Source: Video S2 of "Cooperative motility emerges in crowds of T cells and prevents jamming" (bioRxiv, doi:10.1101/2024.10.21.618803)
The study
The authors film primary mouse T cells migrating in microfluidic channels so narrow that cells cannot overtake each other, and compare the recordings with computer simulations, to study how crowding and contact between cells affect T cell movement.

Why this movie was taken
It is a zoomed-in example, cropped from a larger recording of many parallel channels, of several T cells close together in one straight channel. The T cells come from lymph nodes of Lifeact-GFP x nTnG mice, were activated with anti-CD3/CD28, cultured with IL-2 and used on day 4. The PDMS channel is 6 µm wide and 5 µm high, coated with fibronectin, with no added chemokine. F-actin (Lifeact-GFP) is shown in grey on a white background and nuclei (tdTomato) in blue. Widefield imaging, 20x objective, single z-plane, one frame every 20 s; the printed clock runs from 00:04:20 to 00:09:40. The channel runs horizontally. Scale bar 20 µm.

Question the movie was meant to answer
How do neighbouring T cells behave over time, individually and relative to each other, when confined to a single lane?

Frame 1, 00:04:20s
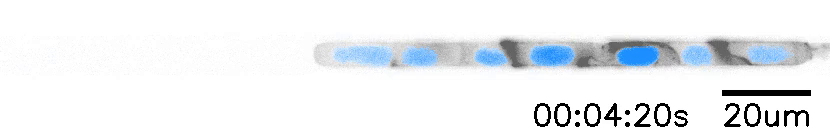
Activated mouse T cells fill a 6 × 5 µm fibronectin-coated channel, each plugging the lane so that none can pass another. T cells are known to move in an amoeboid way: actin polymerizes at the front, myosin II contracts the rear, and confinement supplies traction through friction or weak adhesion to the walls. With no added chemokine, each cell must polarize on its own or take cues from its neighbours. The experiment asks whether contact makes cells stall, reverse, push or travel together.

At the start, seven nuclei sit in single file in a continuous train about 110 µm long, roughly one every 15 µm, with no clear gaps between cells. The nuclei are mostly elongated along the channel. Lifeact is uneven: dense, often oblique F-actin bands lie between several nuclei, close to where neighbours must meet, while other cytoplasm is pale. These bands could be protrusive fronts, contractile rears or actin gathered at contacts, and differences in Lifeact expression between cells may add to the contrast. The end cell facing the empty lane is blunt and rounded, whereas the opposite end tapers into a thin extension resembling a uropod or retraction tail. The train is therefore probably polarized toward the open lane, but one frame cannot show movement.

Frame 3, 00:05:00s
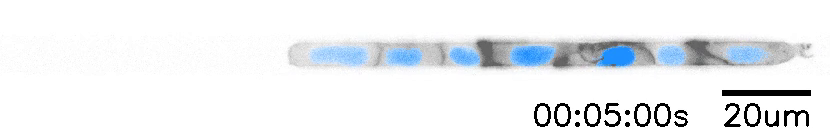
The seven T cells advance together into the empty lane, confirming the suspected polarity. The leading edge moves about 6 µm in 40 s and most nuclei shift about 4.5-6 µm, covering more ground in the second 20 s. The second nucleus lags, moving only about 3.5 µm: the leader draws about 2 µm ahead of it, while the third closes up behind it by about 2 µm. So the cells already differ in speed inside a train that keeps its order and opens no gap, as a thin F-actin line becomes clear between the first and second cells, probably their contact.

The dense F-actin bands travel with the cells. The band ahead of the fourth nucleus turns from oblique to more upright and fades backward along the walls, so it is probably that cell's actin-rich front pressed against the third cell's rear. The seventh cell has a similar band. Followers therefore seem to keep their own polarized machinery, but shared motion cannot separate pushing from independent crawling at matched speeds.

The fifth nucleus tapers on its forward side beside curved actin structures, suggesting local deformation. The last cell's tail trails behind and curls, consistent with a rear that is being pulled in.

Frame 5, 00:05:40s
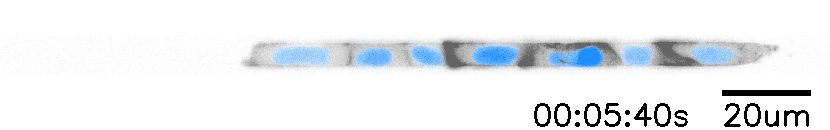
The train now moves faster, with all seven nuclei advancing about 7-8.5 µm in 40 s (roughly 11-13 µm/min), and more of that again in the second half. Order and contact hold, and the last cell's tapered rear keeps pace as its curled tail shortens, so the whole group retracts as well as extends.

The leader stretches from about 20 to 24 µm because its front gains about 10 µm while its contact with the second cell moves only about 6 µm. Its blunt front becomes a pointed foot along one wall, darker in Lifeact, probably a local actin-driven protrusion. The leader thus appears to crawl actively, although pushing from behind remains possible.

The fourth cell's frontal F-actin band tilts, then becomes a concave cup bracing both walls, so its angle fluctuates; the earlier upright shift was not a lasting change. The fifth nucleus extends a fainter forward lobe around curved actin, probably squeezed by the cortex or by contact with its neighbour.

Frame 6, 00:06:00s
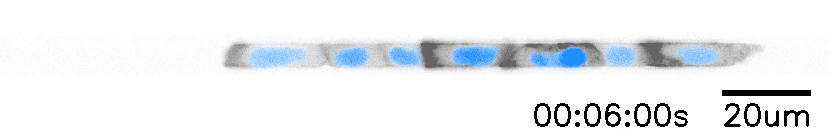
The train keeps advancing, but its front half now outpaces its rear. Over 20 s the leader's nucleus moves almost 6 µm, the second and third about 5 µm, the fourth about 4.5 µm and the last about 3 µm, so the chain of nuclei lengthens by nearly 3 µm. No clear gap opens, because the cells take up the difference by changing shape. Rear cells pushing alone would tend to compress the train, so this stretching favours active crawling by the forward cells, though one interval is weak evidence.

The leader's pointed foot fills out into a broad, oblique, Lifeact-rich front spanning the lane. Its nucleus gains on that front, suggesting the cell body is catching up after the earlier extension, probably through rear contraction.

The fourth cell keeps its actin cup braced along both walls and pressed against the third cell's rear as both advance, as expected of a persistent front. The fifth nucleus's forward lobe becomes rounder and more distinct, with a narrow waist behind it, consistent with continued local squeezing.

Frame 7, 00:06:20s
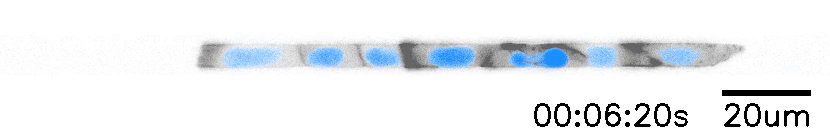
The train speeds up a little, and its rear now nearly keeps pace. Over 20 s the leader and first two nuclei advance almost 6 µm (about 17 µm/min), the third and fourth about 5 µm, and the rear three 4-4.5 µm. The chain of nuclei lengthens only about 1.5 µm more and no gap opens, so the forward cells still draw slightly ahead, consistent with active crawling but not excluding pushing.

The leader's nucleus and Lifeact-rich front advance equally, so its cell body has stopped gaining on that front. The fourth cell keeps its dense frontal band against the third cell's rear; the band's arm along one wall shortens while the other extends rearward, probably reflecting actin turnover within a persistent front.

The fifth nucleus changes most: its waist thins to a faint bridge while forward lobe and main body travel about equally far, so the waist narrows without the lobes being drawn much farther apart. Curved F-actin nearby suggests cortical squeezing, though nuclear fragmentation remains possible.

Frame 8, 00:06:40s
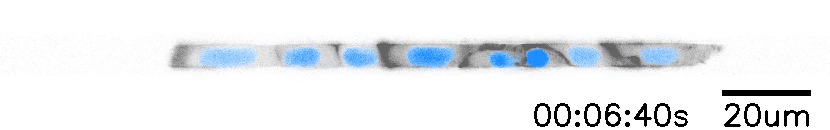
The T cells keep advancing together, with the front half still slightly faster: over 20 s the first four nuclei move about 5-5.5 µm and the rear three about 4-4.5 µm. The chain of nuclei lengthens by a little under 1 µm without opening a gap. This slight stretching has now lasted three intervals, which makes pushing from the rear alone less likely, though neighbours may still push or adhere locally.

Much of the stretch lies around the fifth cell, whose actin-rich front follows the fourth cell by about 5 µm while its nucleus lags. Within that nucleus the forward lobe moves slightly farther than the main body, so the two draw apart by somewhat under 1 µm as they round up. Their bridge is no longer visible as a continuous strand and dense F-actin lies between them. The bridge may be too thin to show against that actin, or the nucleus may have fragmented.

The fourth cell's frontal cup persists against the third cell, but its wall arm that had reached rearward shortens, consistent with actin turnover in a stable front.

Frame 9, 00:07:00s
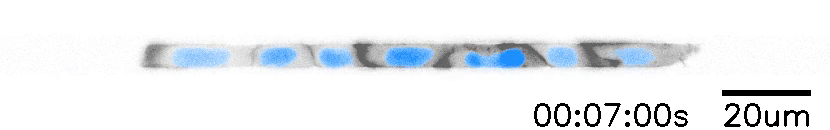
The rear T cells now match the front. Over 20 s the leader's nucleus advances about 6 µm and the other six about 5-5.5 µm, so the chain of nuclei lengthens by less than 1 µm and stays gap-free. The earlier stretching has largely stopped, so it may have been a temporary speed mismatch that the followers corrected by crawling faster, being pulled through contacts, or both.

The fifth cell's lagging nucleus gains slightly on the fourth. A faint bridge again joins its two lobes as the larger one elongates forward, which favours a single, deformable nucleus over the fragmentation considered earlier. The cortical squeeze has probably eased.

The seventh cell's oblique F-actin band becomes more upright and spans the lane as its lagging side catches up, while its nucleus closes on the dense actin patch behind that front. This fits a remodelling, self-polarized front pressed against the sixth cell, with the tail still retracting in step.

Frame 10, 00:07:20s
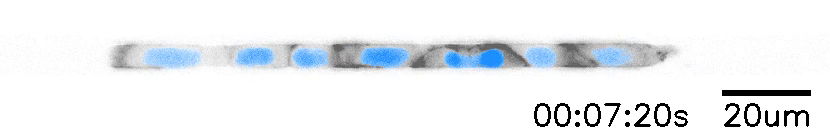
The train keeps advancing, but stretching resumes at its front, so the speed matching I described last time was brief. The leader holds its high speed, its front and nucleus advancing about 6.5 µm in 20 s (roughly 19-20 µm/min), while the followers' nuclei move about 5-5.5 µm. Nearly all the net lengthening, a little over 1 µm, lies between the first two nuclei, where pale cytoplasm extends without a visible gap. A leader drawing ahead of the cell behind it is hard to explain by pushing alone. It keeps a dense Lifeact band across its front, which fits self-driven crawling, although contact could still transmit some force.

The seventh cell's F-actin front thins mid-lane but stays dense along both walls, and the patch ahead of its nucleus shrinks. Because the cell still advances about 5 µm, this probably reflects actin turnover within a working front rather than collapse. Its tail retracts in step, with dense F-actin at the tip. The fifth nucleus keeps its two lobes and the bridge between them, further supporting one deformed nucleus.

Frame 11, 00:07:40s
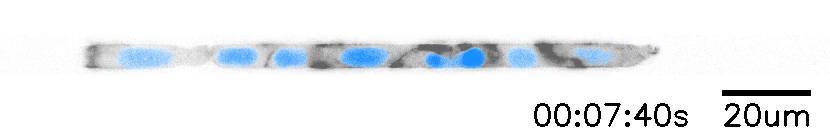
The leader pulls further ahead as its followers slow. Over 20 s its front and nucleus advance about 6 µm, while the other six nuclei move only 4-4.5 µm, and the first two nuclei separate by another 2 µm or so. The leader's pale rear narrows to a thin neck beside the second cell, where the cytoplasm no longer fills the lane. This probably marks formation of a uropod-like tail and a shrinking contact, with little push transmitted across it, so the leader's sustained speed favours self-driven crawling. A thin link still joins the cells, so they have not clearly separated.

The oblique F-actin border between the fifth and sixth cells becomes nearly upright because its trailing side moves up about 6 µm and its leading side only about 2 µm. It probably belongs to the fifth cell's rear, which would fit cortical contraction catching up. The seventh cell's front regains a dense oblique band, supporting turnover rather than collapse.

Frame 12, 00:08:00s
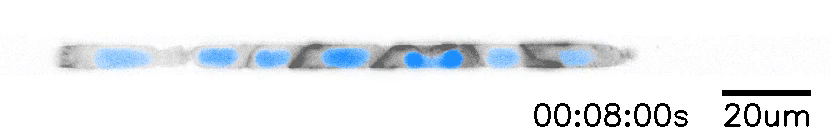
The train keeps its order and direction, and the leader's advantage narrows. Over 20 s its front advances about 6 µm but its nucleus only about 5 µm, while most followers' nuclei move roughly 4-4.5 µm. The leader's dense frontal Lifeact band breaks into spots and weakens as its nucleus slows, as expected if that actin front had been driving its lead; one interval cannot show which comes first. Its thin rear neck travels forward with it, still linked to the second cell by adhesion or simple contact.

The fourth cell's blocky F-actin front becomes an oblique band spanning the lane, with one side reaching farther along its wall against the third cell. Its nucleus keeps pace with its neighbours, so this probably reflects actin remodelling within a working front.

The fifth nucleus's lobes become more equal as the forward one enlarges slightly and the rear one shrinks, with the bridge still visible. Nuclear contents are probably shifting through the constriction, which again favours one nucleus. The last cell's tail retracts about 5 µm, so the rear keeps up.

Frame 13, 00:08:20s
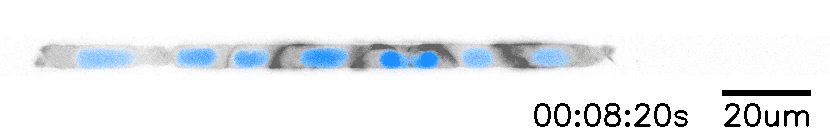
The followers now catch up with the leader, reversing the stretching of the last minute. Over 20 s the leader's nucleus advances only about 4 µm, the second to fourth about 4.5-5 µm and the rear three about 5.5-6 µm, so the chain of nuclei shortens by about 2 µm. The leader thus slows while the rear is at its fastest, as if the burst of speed reached the rear of the train later than the front. Followers therefore are not simply towed at the leader's pace. They probably crawl actively and close up, and contact may transmit some push, although the leader slows rather than being driven faster.

The leader's frontal Lifeact thins to dark patches at the edge, in keeping with its slowing, as the front tilts to a pointed foot along one wall. Its thin rear neck fills out somewhat, with the link to the second cell intact.

The seventh cell's thin frontal F-actin band and separate wall patch merge into one thick oblique band as it keeps pace with the sixth, consistent with a strengthened, self-driven front. The fourth cell's front returns to a more upright cup. The fifth nucleus's bridge becomes patchier while its lobes keep their spacing, so the constriction persists.

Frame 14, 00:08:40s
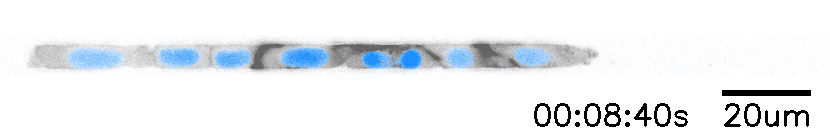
The leader nearly halves its speed, and its followers take up the slack. Over 20 s its front and nucleus advance only about 1-2 µm, while the other six nuclei move about 3.5-4.5 µm, so the first two nuclei draw about 2 µm closer. The leader's front is now almost as Lifeact-pale as the rest of the cell: it has lost the dense band that it carried while moving fast, which fits a speed set largely by its own actin front. Its stretched rear shortens and fills more of the lane. The followers evidently don't depend on being pulled by the leader, and they have not driven it faster; the compliant rear probably absorbs their advance, though some push could still be transmitted.

The seventh cell's thick F-actin band splits into a dense mass along one wall and a small patch along the other, beside its nucleus. Since the cell still keeps pace, last note's "strengthened" front was probably transient turnover. The fifth cell's frontal F-actin shifts from a lane-spanning band to a dense strip along one wall beside its two-lobed nucleus, whose forward lobe dims and shrinks slightly. The fourth cell's actin cup persists, and the last cell's tail retracts in step.

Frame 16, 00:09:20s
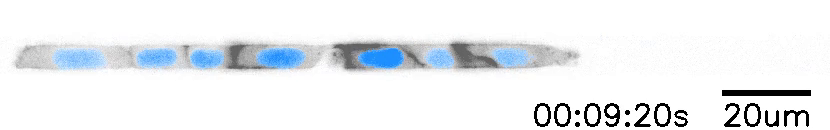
The train slows and loosens mid-chain. Over 40 s the leader's nucleus advances about 3.5 µm and the other readily tracked nuclei 4.5-6 µm, roughly half the followers' earlier speed; the first 20 s are the slowest and the cells then begin to pick up. The leader's foot advances about 3 µm in the first 20 s, then stalls while its front fills out. The second nucleus keeps closing on it, so any push from behind still fails to speed the leader up.

Between the fourth and fifth cells, a pale space opens across the lane in the second 20 s, the clearest near-separation so far. Both cells make it: the fourth keeps its actin cup and carries its rear forward almost 3 µm, while the fifth cell's front creeps about 1 µm and then draws back by about 2 µm before rebuilding a dense F-actin band behind a faint, speckled remnant. The fourth thus advances without visible support from behind, favouring self-driven crawling, and the fifth is clearly not towed along with it.

The fifth nucleus's forward lobe becomes faint and patchy as the rear lobe enlarges; then both are replaced by one compact nucleus whose rear has moved up about 4 µm. This strongly favours one reversibly constricted nucleus over fragmentation; probably the cortical squeeze released as the rear contracted.

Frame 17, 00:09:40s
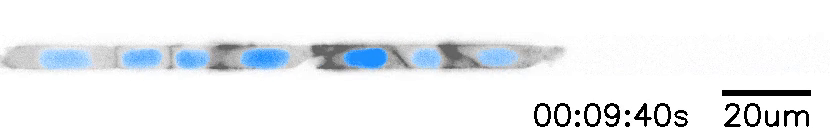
The fifth cell crawls up and regains contact with the fourth along one wall, so their near-separation was brief, although a pale wedge remains along the other wall. Over 20 s its F-actin-rich front advances about 4-6 µm while its nucleus moves about 3.5 µm. The front reshapes into two dense arms along opposite walls around a pale notch facing the fourth cell's rear. The front reaches into space that its neighbour had vacated and gains on its own nucleus, so towing is an unlikely explanation and a push from behind a poor one; actin-driven protrusion against the walls probably drives it. Its nucleus stays single and compact, supporting reversible constriction.

All seven nuclei now advance about 3-3.5 µm, including the leader, whose front moves again after its stall but now touches the edge of the view, so its shape cannot be judged. The last cell's tail retracts equally.

Across the movie the T cells kept their order and direction while their spacing stretched and closed. This fits self-propelled cells loosely coordinated by contact; some pushing or adhesion remains possible, and forces were not measured.

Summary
Seven activated T cells, each filling the lane, migrate in single file, all in one direction without added chemokine. Amoeboid T cells are known to couple frontal actin polymerization to rear contraction; here, F-actin-rich fronts or bands remodel while tails retract. Between 00:04:20 and 00:09:40 the first nucleus travels about 67 µm and the last about 61 µm, averaging roughly 12 µm/min. The train moves as one pulse: about 6 µm/min at first, 14-16 µm/min from 00:05:40 to 00:08:20, about 6 µm/min by 00:09:00, then recovering. The pulse is staggered. The leader is fastest around 00:06:40-00:07:40 (18-19 µm/min) and slows first; the rear cells peak at 00:08:20. The chain of nuclei therefore stretches from about 90 to 102 µm by 00:08:00, then shortens to about 97 µm. The leader gains a dense Lifeact front as it speeds up and loses it as it slows. Around 00:09:20 a pale gap opens behind the fourth cell as the fifth cell's front draws back; by 00:09:40 the fifth has regained contact along one wall. The fifth nucleus becomes two-lobed, then compact again. Self-propulsion with contact-limited spacing fits best, but forces remain unmeasured.

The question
Neighbouring T cells travel together as a persistent train: same order, same direction, no reversals and similar average speeds. Individually, they fluctuate in speed, length and F-actin organization. The first two nuclei, for example, separate from about 12 to 17 µm by 00:06:00 and to 22 µm by 00:08:00, then return to about 17 µm. The movie answers the behavioural question clearly for this group, but the mechanism only partly. The leader outrunning its follower, its speed rising and falling with its own actin front, and the fifth cell advancing into the gap favour active crawling over passive pushing or towing. In the larger companion recording, the same train keeps its direction for over half an hour in repeated fast and slow phases, its front averaging about 8 µm/min, so this clip catches one fast phase; a single cell later in that channel moves more evenly at about 11 µm/min. That suggests trains may be burstier and perhaps slower, but one train and one cell cannot show whether contact aligns cells or changes their speed or persistence.

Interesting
1. The fifth nucleus narrows into two lobes from about 00:05:20, then becomes compact by 00:09:20, although the channel is straight. Cortical actomyosin may squeeze it, or the curved F-actin just ahead of it may be a central actin pool, which compressed dendritic cells and activated T cells build between front and nucleus (PMC12307229). I am fairly confident of reversible deformation, unsure of the cause. Confocal imaging with lamin and myosin reporters, plus myosin, Arp2/3 or DOCK8 perturbation, would test it.

2. Lifeact-pale and Lifeact-dense cells keep similar average speeds, yet within the pale leader a denser front goes with faster movement. Reporter levels may differ between cells, so actin change within a cell may be more telling than its total. The contrast is clear, its meaning uncertain. Comparing Lifeact with phalloidin in the same cells, and with single-cell speeds, would help.

3. The fourth cell's F-actin front remodels but persists against the third cell's rear, suggesting that contact need not extinguish protrusion and might even stabilize it. Persistence is well supported, stabilization speculative. Tests could compare fronts before and after contact, ablate the cell ahead, or block candidate T cell-T cell adhesion such as LFA-1/ICAM-1.

